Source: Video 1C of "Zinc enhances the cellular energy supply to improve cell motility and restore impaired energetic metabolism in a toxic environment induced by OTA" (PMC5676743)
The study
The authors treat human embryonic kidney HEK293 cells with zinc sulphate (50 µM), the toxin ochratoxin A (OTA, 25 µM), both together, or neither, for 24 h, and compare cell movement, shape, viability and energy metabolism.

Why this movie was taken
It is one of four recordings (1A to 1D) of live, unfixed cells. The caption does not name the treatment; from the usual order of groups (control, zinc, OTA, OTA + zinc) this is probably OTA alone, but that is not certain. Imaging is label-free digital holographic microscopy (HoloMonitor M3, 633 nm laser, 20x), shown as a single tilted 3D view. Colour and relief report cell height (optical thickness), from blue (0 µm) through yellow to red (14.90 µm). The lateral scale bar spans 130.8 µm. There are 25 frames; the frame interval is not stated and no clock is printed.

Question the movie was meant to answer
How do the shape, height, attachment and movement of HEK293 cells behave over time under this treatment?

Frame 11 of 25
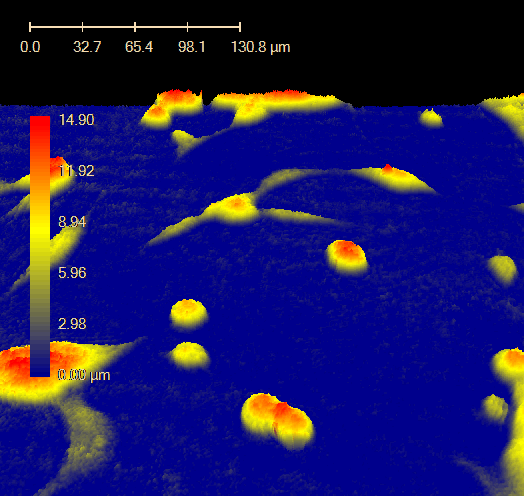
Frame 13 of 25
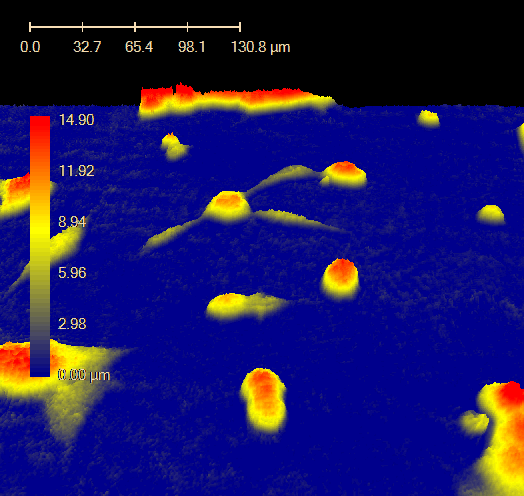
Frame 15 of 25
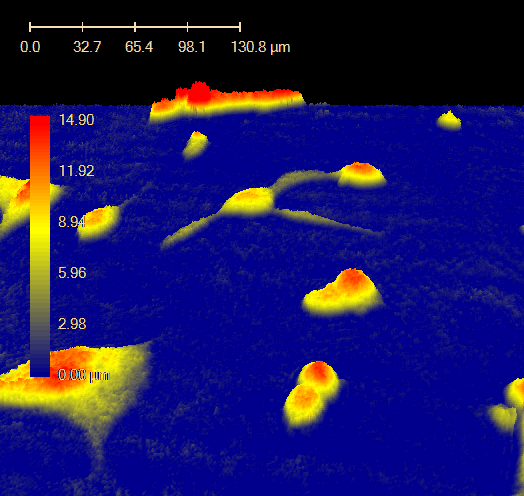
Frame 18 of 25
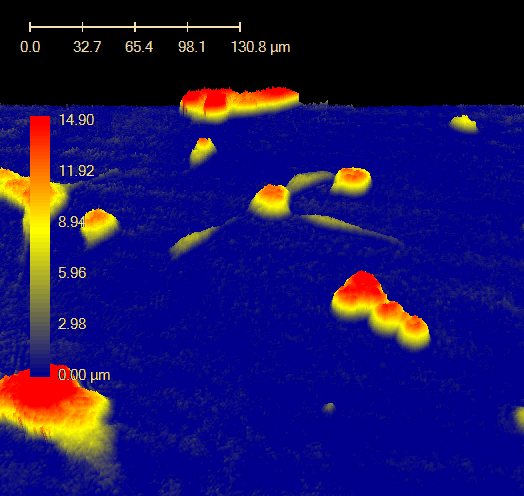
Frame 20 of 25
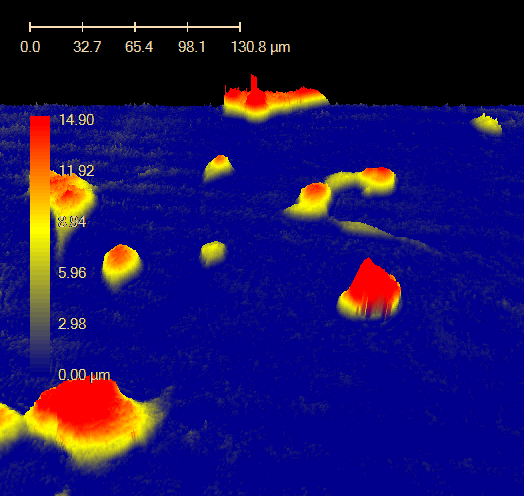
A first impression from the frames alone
Rounded cell briefly becomes two-lobed, then returns to one taller dome: possible failed cleavage or giant bleb. The frames show a single dome at frame 15. At frame 16 it lowers and gains a smaller, lower lobe on the side away from the arm. At frame 17 there is again one dome, now taller. Small bumps also appear at its near base in other frames (about 13-14 and 19-21). My notes missed this. Possible readings are a cytokinesis that regressed (leaving a binucleate cell), one very large bleb that was retracted, or a brief sideways protrusion. Regressed cleavage would matter because OTA is known from other work to disturb mitosis, but the treatment here is not confirmed and only one frame shows the two lobes.

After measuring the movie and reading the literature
Rounded kidney cell briefly shows two lobes
In the toxin-treated movie one rounded kidney cell (1 of 1 followed closely) has a large and a small lobe in one of 25 frames and is a single dome again in the frames after; no second cell is seen coming or going, but whether this was a failed division or only a shape change cannot be decided from the movie.

The tests that would decide the cause (a nuclear label, overhead phase volume, imaging every few minutes) cannot be run on these files. What follows rests on one cell and one clearly two-lobed frame.

The event is real. In frame 16 the rounded cell at the end of the curved arm has a main lobe 11.4 µm high, a notch at 6.4 µm and a side lobe 9.6 µm high on the side away from the arm. The side lobe is 30% of the visible area and 28% of the summed height. Frame 15 shows one elongated dome. Frame 17 is taller, 14.0 µm, but keeps a shoulder of about 9.4 µm where the lobe was; frame 18 is compact. The small bump at the base is a separate nub on the opposite side.

A second cell passing by is unlikely but not excluded. Visible area stays between 716 and 782 px over frames 12 to 18, and summed height does not rise at frame 16. Known merging bodies add up within 2% and 6%. No free body lies to the right in frames 13 to 19. Against this, a tilt-dependent projected volume is 4-13% higher at frame 16 than in its neighbours, and single bodies elsewhere vary by 11-27% between frames. A seam is unlikely: both lobes are smooth and below the display ceiling.

The overhead OTA panel of Fig 1A shows the same group of cells, so the treatment is OTA. Fig 1E and 1G have 25 hourly points, so frames are probably an hour apart, too sparse to follow mitotic rounding or a bleb. In control movie 1A one cell goes from a compact dome to two lobes, one apparent body, then two separate cells: a completed division. The OTA cell was elongated beforehand, lobed unequally and never separated. In 1D one cell is two-lobed for four frames and then one dome. So reversal is seen in 1 of 3 other movies, and that one also contains OTA.

I favour a shape change without division, at about 50%; contraction as its mechanism is untested. Regressed cleavage stays at about 15%. Double summits at frames 19-20 would fit two nuclei but lie near the ceiling. The nearest paper opened shows failed cytokinesis in HEK293 spheroids with labelled chromatin; OTA is already linked to mitotic defects. Ordinary blebs retract in 1-2 min, which counts against a simple bleb. Little is left as new, and interest is low.

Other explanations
1. Regressed cleavage leaving a binucleate cell, about 15%. For: clear notch, no separation, OTA linked to mitotic defects, double summits at frames 19-20 (14.0/13.0/14.9 and 13.2/12.6/14.9 µm). Against: no spherical stage sampled, unequal lobes, no nuclear label; the summits lie near the 14.9 µm ceiling.
2. Two daughters pressed together and never separating, about 13%. For: the dividing pair in control 1A looks like one body for one frame (17). Against: no separation here in nine further frames.
3. A passing or hidden second cell, about 12%. For: the far side is hidden, projected volume is 4-13% up at 16, and frames are widely spaced. Against: no 28% step in area or summed height, summed height rises rather than falls at 17, and no free body on the right in frames 13-19.
4. Reconstruction seam or phase error, about 4%. Against: smooth lobes, heights below the ceiling, no streaks as in frames 20-25, neighbours continuous at 16.
5. Other, about 6%.

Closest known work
Nearest: PMC5438690 (opened passages): HEK293 spheroids filmed live; anaphase cells begin to separate, fail and become one binucleate cell. Same: HEK293, two lobes returning to one. Differs: labelled chromatin, minute sampling, spheroids, no toxin. Left as new: only an unlabelled example in a flat OTA-treated culture, of unknown cause.
PMC4632591 (opened passages): bleb expansion 10-30 s, retraction 1-2 min. Same: a protrusion retracted. Differs: much faster.
PMC10165398 (opened passages): interphase cells round up by actomyosin contraction after partial loss of adhesion, over 15 min. Same: rounding without division. Differs: enzyme-triggered HeLa, no large lobe in the passages read.
PMC12858599 (opened passages): cites OTA mitotic disruption. Differs: no live shape record in the passages read.
PMC7017252 (abstract only): OTA G1 and G2 arrest in human kidney lines.

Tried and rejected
Passing second cell: tested by area, summed height and a search for free bodies with merging neighbours as control; made unlikely, not excluded. Ground-projected volume depends on an unknown tilt; it is reported because it leans slightly the other way. Maximum heights from a check included colour-bar border errors (spurious 14.9) and were redone in a check. The background check in a check gave a mean of 2.9 µm and s.d. of 3.4 µm, so its box was not background; it is not used. Basal nub as source of the lobe: rejected, opposite side and much smaller. Binucleation from double summits: undecidable near the display ceiling. Rate of such events per treatment: not counted.

